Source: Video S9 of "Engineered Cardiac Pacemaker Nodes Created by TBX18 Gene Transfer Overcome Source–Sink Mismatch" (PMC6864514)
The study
The authors transduce neonatal rat ventricular myocytes (NRVMs) with TBX18, to make induced pacemaker cells, or with GFP as control, form them into spheroids of about 1000 cells, and pattern about 150 spheroids (the "source") against a monolayer of untransduced NRVMs (the "sink").

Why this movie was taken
It is part of the optical mapping of different source and sink layouts. This one is probably TBX18 spheroids in design iii, where the sink touches the source along one border and is three times longer than in design ii; group and layout are not labelled in the frames. The whole construct is loaded with the calcium dye Rhod-2 AM and imaged on day 9 or 10, apparently at baseline. Colour is a pseudocolour display, with dark blue as background; no colour scale is given. Acquisition was at 500 frames per second over a mapping area of about 3 × 3 cm. A counter is printed at top left without a unit. No scale bar.

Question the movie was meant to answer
Where do spontaneous calcium waves start in the construct, and in which direction do they travel?

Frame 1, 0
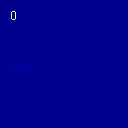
The construct joins two kinds of heart tissue: a source of about 150 spheroids, probably of TBX18-transduced myocytes, and a sink, a sheet of untransduced ventricular myocytes meeting it along one border. In other work TBX18 lowers inward-rectifier current and connexin 43 in ventricular myocytes (PMC13318123) and, in neonatal rat cells, raises the pacemaker-channel gene Hcn4 and spontaneous beating (PMC11410671), so they should depolarise by themselves between beats. To drive the sink, the spheroids must pass enough current through gap junctions to bring resting neighbours to threshold while those neighbours pull the source back toward rest. A long sink probably adds to that load. Each action potential opens L-type channels and releases calcium from the sarcoplasmic reticulum, which Rhod-2 reports, so the order in which regions brighten shows where a beat starts and where it travels.

No beat is visible at clock 0, but the frame does not confirm diastole either: loaded tissue shows hardly more signal than empty dish, so it gives no reading of resting calcium. The few barely brighter patches are too faint and blocky to count as early release. Slow pacemaker depolarisation could already be under way, but a calcium dye would hardly show it. The source, the border and the sink cannot be told apart yet.

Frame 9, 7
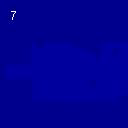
The construct shows no calcium wave. Rhod-2 is marginally higher than at clock 0, but by the same tiny amount in every part of the tissue: a broad sheet and a narrow block joined to one end of it rise together and stop at the tissue's edges. A conducted beat should instead show a bright front with resting tissue ahead of it. In other neonatal rat ventricular monolayers waves travel at roughly 19 to 27 cm/s (PMC5431527, PMC3564921); if each count is one 2 ms camera frame, a wave would cover only about 3 to 4 mm in this interval, too little to raise the whole construct evenly. An equal step everywhere is more likely the start of the display or of a filter than sarcoplasmic reticulum release.

The faint outline therefore shows where dye-loaded tissue lies. The narrow block could be the spheroid source and the sheet the sink, but that is a guess. Pacemaker cells could be drifting toward threshold without enough calcium entry to register. The origin and direction of the beat remain open.

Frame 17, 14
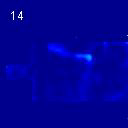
The construct has probably not started a beat. Rhod-2 now stands out along a strip near one side margin of the sheet, most strongly in a small spot at one end, but the strip appears over its whole length of about 1 cm within 7 counts. At usual monolayer speeds and 2 ms per count, a conducted wave would have covered 3 to 4 mm. The strip also has no moving front, and the sheet around it and the narrow block stay close to rest, although release in well-coupled myocytes should spread. A fixed local difference, such as more dye, thicker tissue or an uneven baseline, becoming visible as the display settles explains this better than release. Injured edge cells holding high calcium are possible, but that is a guess.

Local release that fails to spread cannot be excluded from this interval alone. No origin or direction can be read yet.

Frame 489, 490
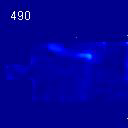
The construct remains in diastole, with no calcium wave visible starting or crossing it in this interval. The strip near the side margin keeps its place, length and nearly its brightness throughout. Released calcium should be cleared by SERCA and the sodium-calcium exchanger within a few hundred milliseconds, and release in well-coupled cells should spread; here the bright end only flickers slightly and its neighbours stay at rest. The strip is therefore a standing difference, such as thicker tissue, more dye or imperfect background subtraction. Injured edge cells holding high calcium are possible, but that is a guess.

The quiet period lasts nearly 1 s if each count is one 2 ms camera frame. That fits an ordinary pause between beats, so it does not show that the pacemaker cells have failed to drive the sink. Origin and direction remain unknown.

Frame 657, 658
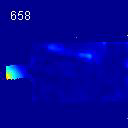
The first clear beat has begun, in the narrow block of tissue at one end of the construct, probably the spheroid source. Its Rhod-2 signal was still at rest at clock 651 and is strongly raised by 658, as expected when pacemaker cells reach threshold and L-type calcium entry triggers sarcoplasmic reticulum release. Calcium is highest at one of the block's two outer corners and falls obliquely toward the junction. This suggests that the beat started near that corner and is spreading inward, although thicker spheroids or more dye there could exaggerate the gradient.

The broad tissue, probably the sink, has not fired. Cells far from it should lose the least current to resting neighbours, which could explain an origin at the outer end, but both outer corners share that advantage, so local differences between cells probably decide which one leads. Whether the source can drive the sink remains untested.

The block's narrow mouth onto the sheet is the likely source–sink border, and the unchanged strip is not where this beat began.

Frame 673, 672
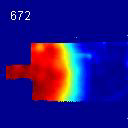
The source has captured the sink: the beat crosses the junction and travels away from the source through the broad tissue. By 665 Rhod-2 is high along the narrow block and a rounded front fans out from its mouth; by 672 the front is well into the sink, with resting tissue ahead. The source is now almost evenly bright, so the gradient at 658 mainly reflected timing and supports an origin near the outer corner.

The mouth is where conduction should be weakest, because few active cells must charge many resting ones through gap junctions. No pause shows there at this sampling, though a brief delay could be missed. The front flattens as it spans the sheet's width, so the load per active cell probably falls.

It advances nearly 8 mm in 7 counts if the field is 3 cm wide. At 2 ms per count that is about 55 cm/s, roughly twice the 19 to 27 cm/s measured in other such monolayers (PMC5431527, PMC3564921), so the clock or scale remains uncertain. From 658 to 665 the front also travelled about 7 mm through the block and its mouth. TBX18 myocytes conduct slowly in other work (PMC11410671), so a source almost as fast as the sink fits that identity poorly. Tissue behind stays bright because release outlasts the front's passage.

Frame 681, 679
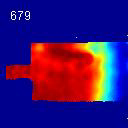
The sink now carries the beat on its own. Its resting myocytes fire in turn, each group probably regenerating the current with its sodium channels, so the source need not drive distant cells. In these 7 counts the front advances about 8 mm on the same assumed scale, much as before, and is nearly straight across the sheet. That steady pace suggests the main source-sink challenge lay at the mouth; a longer sheet adds little load once the wave is planar. The far end is still at rest, so full capture is not yet shown.

Near one side edge, the leading edge of the calcium rise keeps pace, but the signal behind it is weaker. This points to smaller or slower release, or less dye, rather than conduction block. Beside it, the strip that was already raised at rest now fires with its surroundings. It looked ahead of the front at 672 only because of that raised level: by then it had risen no more than tissue level with it, so it is no faster strand. Source calcium may be just past its peak, but the drop is slight.

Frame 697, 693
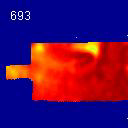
The source has now captured the whole visible length of the sink. By 686 the wave has nearly filled it, and by 693 Rhod-2 is high to the edge of the field, so this beat runs one way, from source to far sink, with no visible block. Any sink beyond the field is untested.

Calcium removal is now starting in the same order. Rhod-2 falls first in the source, most at its outer end, then in the adjoining sink, while the last-activated tissue stays near its peak. This probably reflects SERCA and the sodium-calcium exchanger overtaking release in cells that fired earlier, and it supports the outer-end origin. TBX18 cells might also clear calcium faster, but their head start alone could explain the difference.

The weak patch at the side edge rises only to a modest level by 686, then slips slightly while tissue beyond it is fully active. Slow release there now looks less likely than a smaller transient or less dye.

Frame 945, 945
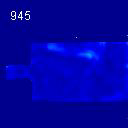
The construct relaxes back into diastole, clearing this beat's calcium quickly at first and then slowly. Rhod-2 loses most of its rise by 735, is low by 777, and only a faint tail drains away by 945. This probably reflects SERCA refilling the sarcoplasmic reticulum, with the sodium-calcium exchanger expelling the rest. Half the rise is gone about 45 counts after each region fires, in source and sink alike; at 2 ms per count that is 90 ms, brisk for such cells.

Across the sink, recovery follows activation: at 735 Rhod-2 is lowest near the source and highest at the far end, which is last to settle. The source, however, now sits slightly above the adjoining sink despite firing first. It takes about 80 counts to lose three-quarters of its rise against about 67 in the sink, so only its late tail is slower. This argues against faster clearance in the source cells. Slower SERCA or exchanger removal, or thicker spheroids, could explain it.

Two patches near the side edge stay raised without spreading; one, the end of the old strip, is near its earlier level and the other has settled a little higher than before the beat. They are probably baseline differences rather than new release. No second beat starts by 945.

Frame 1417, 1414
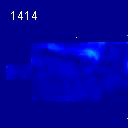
The construct stays in diastole, and no second beat starts in the source or the sink. The first beat's calcium took over 100 counts to clear, so another full beat would probably have shown here. The source has therefore been silent for about 760 counts since firing: roughly 1.5 s at 2 ms per count, a rate below about 40 per minute.

The sink has probably long since recovered its sodium channels, so what sets this pause is likely the source's slow climb to threshold. Weak inward-rectifier current and any funny current would drive that climb while coupled resting neighbours oppose it, but Rhod-2 cannot show it.

Rhod-2 sinks slightly further in the source and along the sink's far side margin, so the calcium tail had not quite finished at 945, though baseline drift could look similar. Drift is under way elsewhere: near the side edge one patch slowly gains signal while the adjoining strip slowly loses it. That is too gradual for release, and neither spreads. A small spot at the sink's far limit flickers without spreading, so nothing here acts as a competing pacemaker.

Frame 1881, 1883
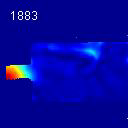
The source fires a second beat on its own, again from its outer end. It was still at rest at 1869; at 1876 Rhod-2 lifts only at the same outer corner that led the first beat, and by 1883 it is highest there and falls obliquely toward the junction. Because the first beat's similar gradient soon evened out, this one probably also reflects activation order. The repeat origin points to a stable leading pacemaker site. Distance from the sink's load could favour the outer end, but the other outer corner shares it, so locally faster or less loaded cells probably fix the site.

The two beats are about 1,225 counts apart: roughly 24 per minute at 2 ms per count. The sink fired no beat of its own in between, so the source sets the rhythm here. No steady Rhod-2 rise precedes firing, so any pacemaker depolarisation or small local calcium release stays below detection.

Calcium is just starting to rise in the sink beside the mouth. Current is probably crossing the junction, but capture on this beat is not yet shown.

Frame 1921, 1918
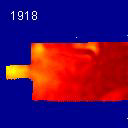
The source captures the sink again, one source beat to one sink beat. From the outer end of the source, Rhod-2 rises through the junction and fans into the sink by 1890. The front is nearly straight across the sheet by 1897 and the visible sink is full by 1911. The pace stays near 7 to 8 mm per 7 counts, with no visible pause at the mouth, so the source probably supplies current comfortably above what its resting neighbours draw. The matching route and pace suggest stable coupling and sodium-channel availability, as expected after so long a rest.

By 1918 calcium is falling first at the source's outer end, then in the near sink, while far tissue stays near its peak: removal again follows activation.

The side-edge patch sits higher at rest than before the first beat and also peaks higher, so its rise is almost unchanged and its cells are not failing. It reaches half of that rise within about one count of tissue level with it, so the wave is not slowed there. The display appears to scale each point to its own range, so the patch's lower peak than its neighbours cannot be read as a smaller calcium transient.

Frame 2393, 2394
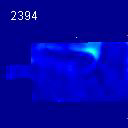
The construct clears the second beat's calcium and settles into diastole, again fast and then slow. Rhod-2 has lost most of its rise by 2002, keeps a modest tail through 2079 and is close to rest by 2156. This resembles the first recovery, so calcium removal, probably mainly by SERCA with the sodium-calcium exchanger, looks reproducible from beat to beat. At 2002 the far end of the sink is still highest, as expected where cells fired last. The source again stays slightly above the adjoining sink although it fired first: it needs roughly 80 counts to lose three-quarters of its rise, the sink under 70. A slower late tail in the source therefore looks real, from slower removal or thicker spheroids.

A thin arc running into the sheet from the side-edge patch stays slightly above its surroundings, then nearly fades by about 2156; uneven baseline or tissue motion during relaxation fits as well as a strand with slower removal. The patch itself persists and slowly strengthens without spreading, while the old strip beside it keeps weakening.

No third beat starts by 2394. Only about 515 counts have passed since the source fired, against about 1,225 between beats, so this silence is expected and the sink again adds no beat of its own.

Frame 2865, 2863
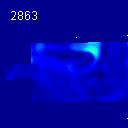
The construct stays in diastole, with no third beat in the source or the sink; earlier beats needed over 100 counts to clear, so a full one would probably have shown. The source has now been silent for about 985 counts, still short of the roughly 1,225 between its first two beats. This fits a slow, regular pacemaker whose membrane is probably creeping toward threshold while the resting sink draws off current. Rhod-2 shows no rise in the source, and if anything sinks slightly toward its outer end, so that climb remains inferred.

The side-edge patch slowly strengthens, and a second patch at the sheet's corner beside the source does the same, while the adjoining strip that was raised at the start of the record sinks to rest. Opposite, slow trends side by side, with no spread, fit tissue shifting a little against the baseline image better than cells gaining calcium, although leak in injured edge cells cannot be excluded. A spot at the sink's far limit brightens slightly around 2709 to 2786, then fades without recruiting neighbours, so the sink again shows no competing pacemaker.

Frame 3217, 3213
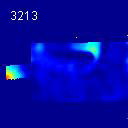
The source fires a third beat, caught about as early as the first: Rhod-2 is highest at the same outer corner, falls obliquely through the block and is still at rest beside the mouth. The source was quiet at 3206, so release began within the last 7 counts. With the sink wholly at rest, as it was at 658, this again shows that the beat starts at a stable leading site in the source and spreads toward the junction, rather than entering from the sink. Capture on this beat is not yet shown.

The second interval is about 1,330 counts against 1,225, roughly 23 per minute at 2 ms per count. A slightly slower climb to threshold could explain the lengthening, but two intervals may show only ordinary variability. Again no sustained calcium rise precedes firing. The side-edge patch stays raised without recruiting neighbours, so the sink still shows no rival pacemaker.

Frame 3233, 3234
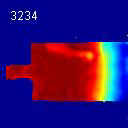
The source captures the sink for a third time. As on the first beat, it was caught before the front reached the mouth, so the crossing can be followed. The edge of the Rhod-2 rise moves 7 to 8 mm out of the source and into the sink by 3220, then 7 to 8 mm in each of the next two 7-count steps, on the assumed scale. The source's current therefore brings resting sink cells to threshold with no delay resolved here, despite the abrupt widening. The front fans out rounded, then straightens across the sheet by 3234 as neighbouring myocytes probably regenerate the current together. Tissue at the far end is still at rest.

A low band beside the side-edge patch looks late at 3227 and weakest at its tip at 3234, but it lies where the strip was raised early in the record and has since sunk. It reaches half of its own rise within about one count of the sheet level with it, so neither conduction nor release is clearly delayed there. The patch nearly matches its neighbours' level, but it started from a raised one, so its displayed rise is still smaller.

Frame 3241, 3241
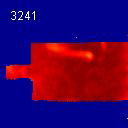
The source has now captured the visible sink for the third time in three beats. The wave covers the last roughly 4 to 5 mm of resting sheet within 7 counts, as expected at its earlier pace, and Rhod-2 is high to the edge of the field. The far margin is slightly below peak, probably because those myocytes fired last and are still releasing calcium. Every beat has therefore run one way, source to far sink, without visible block.

Calcium is already falling at the source's outer end and slightly in the adjoining sink, while the mid-sink stays near peak. SERCA and the sodium-calcium exchanger are probably overtaking release first where the beat began, which again supports that origin.

The low band slips back at the end nearer the source while its tip still rises slightly, the same order. Its peak is below its neighbours' only because its resting level has fallen since the first beat: the rise itself matches the first two beats. The side-edge patch is the mirror case, with a higher rest, a higher peak and nearly the same rise each time. Neither shows a transient that shrank; the baseline has drifted under them.

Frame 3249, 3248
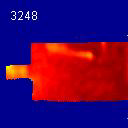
The third beat passes from release to removal, and the recovery now sweeps the construct in the order it fired. Rhod-2 falls furthest at the source's outer corner, less toward the junction and less again across the near and mid-sink. The far sink instead climbs to its peak as the last-fired myocytes finish releasing calcium; only a thin rim at the field's edge remains lower. SERCA and the sodium-calcium exchanger are probably overtaking release progressively along the path, which again supports the outer-corner origin.

The fall is not perfectly graded: Rhod-2 drops noticeably between the source and the sink just inside the mouth. A conduction delay does not explain this, because the upstrokes on the two sides come within about one count. The source begins to fall a few counts sooner after firing than the sink at its mouth, so a slightly briefer plateau of release or a slightly earlier start of removal is likely, helped by a small rise in the sink's resting level. The source's slower late tail after earlier beats argues against faster clearance throughout.

The low band keeps slipping at its source end while its tip has stopped rising, in step with tissue level with it.

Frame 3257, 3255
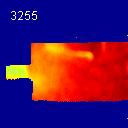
Calcium removal now outpaces release across nearly the whole construct, still in firing order. Rhod-2 has fallen furthest in the source, clearly in the near sink, slightly in mid-sink, and only just from its peak at the far end. The level that marked the source's inner end at 3248 now lies roughly 7 mm further into the sink on the assumed scale, about the activation pace. Recovery is probably not conducted: each group of myocytes clears calcium by SERCA and the sodium-calcium exchanger on a similar local schedule, offset by when it fired.

The source has lost most of its internal gradient, as expected if that gradient mainly reflected timing. The step at the mouth persists. With upstrokes almost simultaneous on its two sides, it reflects a slightly earlier start of the fall in the source rather than a delay in conduction; it is small, since both sides reach half recovery about 45 counts after firing.

The low band, tip included, now declines with its surroundings while staying below them. That offset belongs to its lowered baseline, so it says nothing about how much calcium those cells release.

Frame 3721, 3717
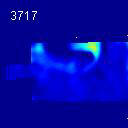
The construct clears the third beat's calcium and returns to diastole along the same fast-then-slow course. Rhod-2 loses most of its rise by 3332, when the far limit is still slightly highest, is close to rest by 3486, and changes little after that. SERCA and the sodium-calcium exchanger therefore probably work reproducibly from beat to beat. The source, first to begin falling, has lost its lead by 3332 and sits level with or just above the adjoining sink. It needs about 78 counts to lose three-quarters of its rise against about 68 there, as after both earlier beats, so its slower late tail is a consistent local difference. Slower late removal or thicker spheroids could cause it.

The side-edge patch, its curved tail and a patch at the sheet's corner beside the source stay raised and do not spread, while the old strip between them settles below the surrounding tissue. Raised and lowered areas lying side by side, drifting in opposite directions over the record, suggest that the tissue has shifted slightly against the baseline image. Leaky or stressed cells remain possible for the raised patches alone.

No fourth beat starts by 3717. Only about 510 counts have passed since the source fired, so its silence is expected, and the sink again adds no beat.

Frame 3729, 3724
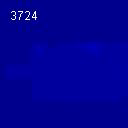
The construct is probably still in diastole; its physiology cannot account for the abrupt loss of Rhod-2 signal. Source, sink and the long-standing side-edge patch all fall together almost to background within 7 counts, whereas SERCA and the sodium-calcium exchanger needed over 100 counts to clear a beat, and in firing order. The patch remains faintly the highest point, so the same pattern has probably been scaled down at the end of processing, as temporal filtering can do. The patch's cells have therefore not visibly recovered. The equally flat, even signal at clocks 0 and 7 is probably the same effect at the start.

No fourth beat is visible here. The evidence remains three spontaneous beats, each starting in the presumed source near the same outer corner and crossing the visible sink one way, with no independent sink beat seen. The source drives this sheet slowly but, in this record, reliably; TBX18's role needs the GFP control, particularly as the source did not show the slow conduction expected of TBX18 cells.

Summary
The presumed spheroid source paces the sheet. Its cells reach threshold by themselves, probably through weak inward-rectifier current and perhaps funny current, and pass current through gap junctions until resting sink myocytes fire and regenerate the beat. Rhod-2 reports the calcium release that follows. The construct beats three times, with release first seen at clocks 658, 1876 and 3213. Each time Rhod-2 rises first at the same outer corner of the source, then fans through the mouth, straightens across the sink and reaches its visible far end about 25–28 counts later. Calcium then falls in roughly the firing order, half of it within about 45 counts everywhere, probably through SERCA and the sodium-calcium exchanger; only the source's late tail is slower (about 80 counts to three-quarters recovery against about 68 in the sink). Long diastoles follow, about 1,225 and 1,330 counts between beats (roughly 23–24 per minute at 2 ms per count), with no independent sink beat. The abrupt signal changes at the start (0–14) and end (3717–3724) are probably processing effects.

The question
Spontaneous waves start in the narrow block, near one outer corner, and travel one way through the junction to the sink's far end. Frames 658, 1876–1883 and 3213 show the origin; 665–693, 1890–1911 and 3220–3241 show the direction and full capture. For this construct the answer is clear: three of three beats agree, and 658 and 3213 both catch the source active with the sink at rest. The display can show the opposite: in an unlabelled companion recording of a similar shape, the wave starts in the sheet and enters the block. The answer is only partial for the study, because the block's identity as source, the TBX18 group and the layout are unlabelled. One recording without an identified GFP control cannot show that TBX18 causes this behaviour.

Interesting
1. The leading site stays at one outer corner, ahead of the other outer corner by about 1.5–3 counts on every beat. Distance from the sink's load could favour the outer end but not one corner, so locally faster or less loaded cells probably fix it. Confidence is high for the outer end and fairly high for the corner. Test: map voltage at higher magnification, then move the junction or silence the corner.

2. The wave crosses the abrupt widening with no resolved pause, at about 55 cm/s in the sink on the assumed clock and scale, against 19–27 cm/s in other such monolayers (PMC5431527, PMC3564921). The block conducts almost as fast along its length. In another unlabelled companion recording, on the same assumptions, the driving block conducts at only about 7–9 cm/s and its sheet at about 26 cm/s. TBX18 lowers connexin 43 and slows conduction in neonatal rat myocytes (PMC11410671), so this source looks better coupled than expected, or may not be TBX18 tissue. Confidence is high for capture, moderate for a source that is not slow, low for absolute speed. Test: confirm the group, map unfiltered voltage and stain connexin 43 across the block and mouth.

3. Patches near the sink's side edge slowly gain resting signal while the strip beside them loses it, yet each keeps almost the same rise on all three beats and fires within a few counts of the front. Each point appears scaled to its own range, so these are probably baseline drift or slight tissue shift rather than changed calcium transients. Confidence is high that they do not block the wave, moderate for drift. Test: use raw or ratiometric calcium signals with a contraction blocker and viability staining.

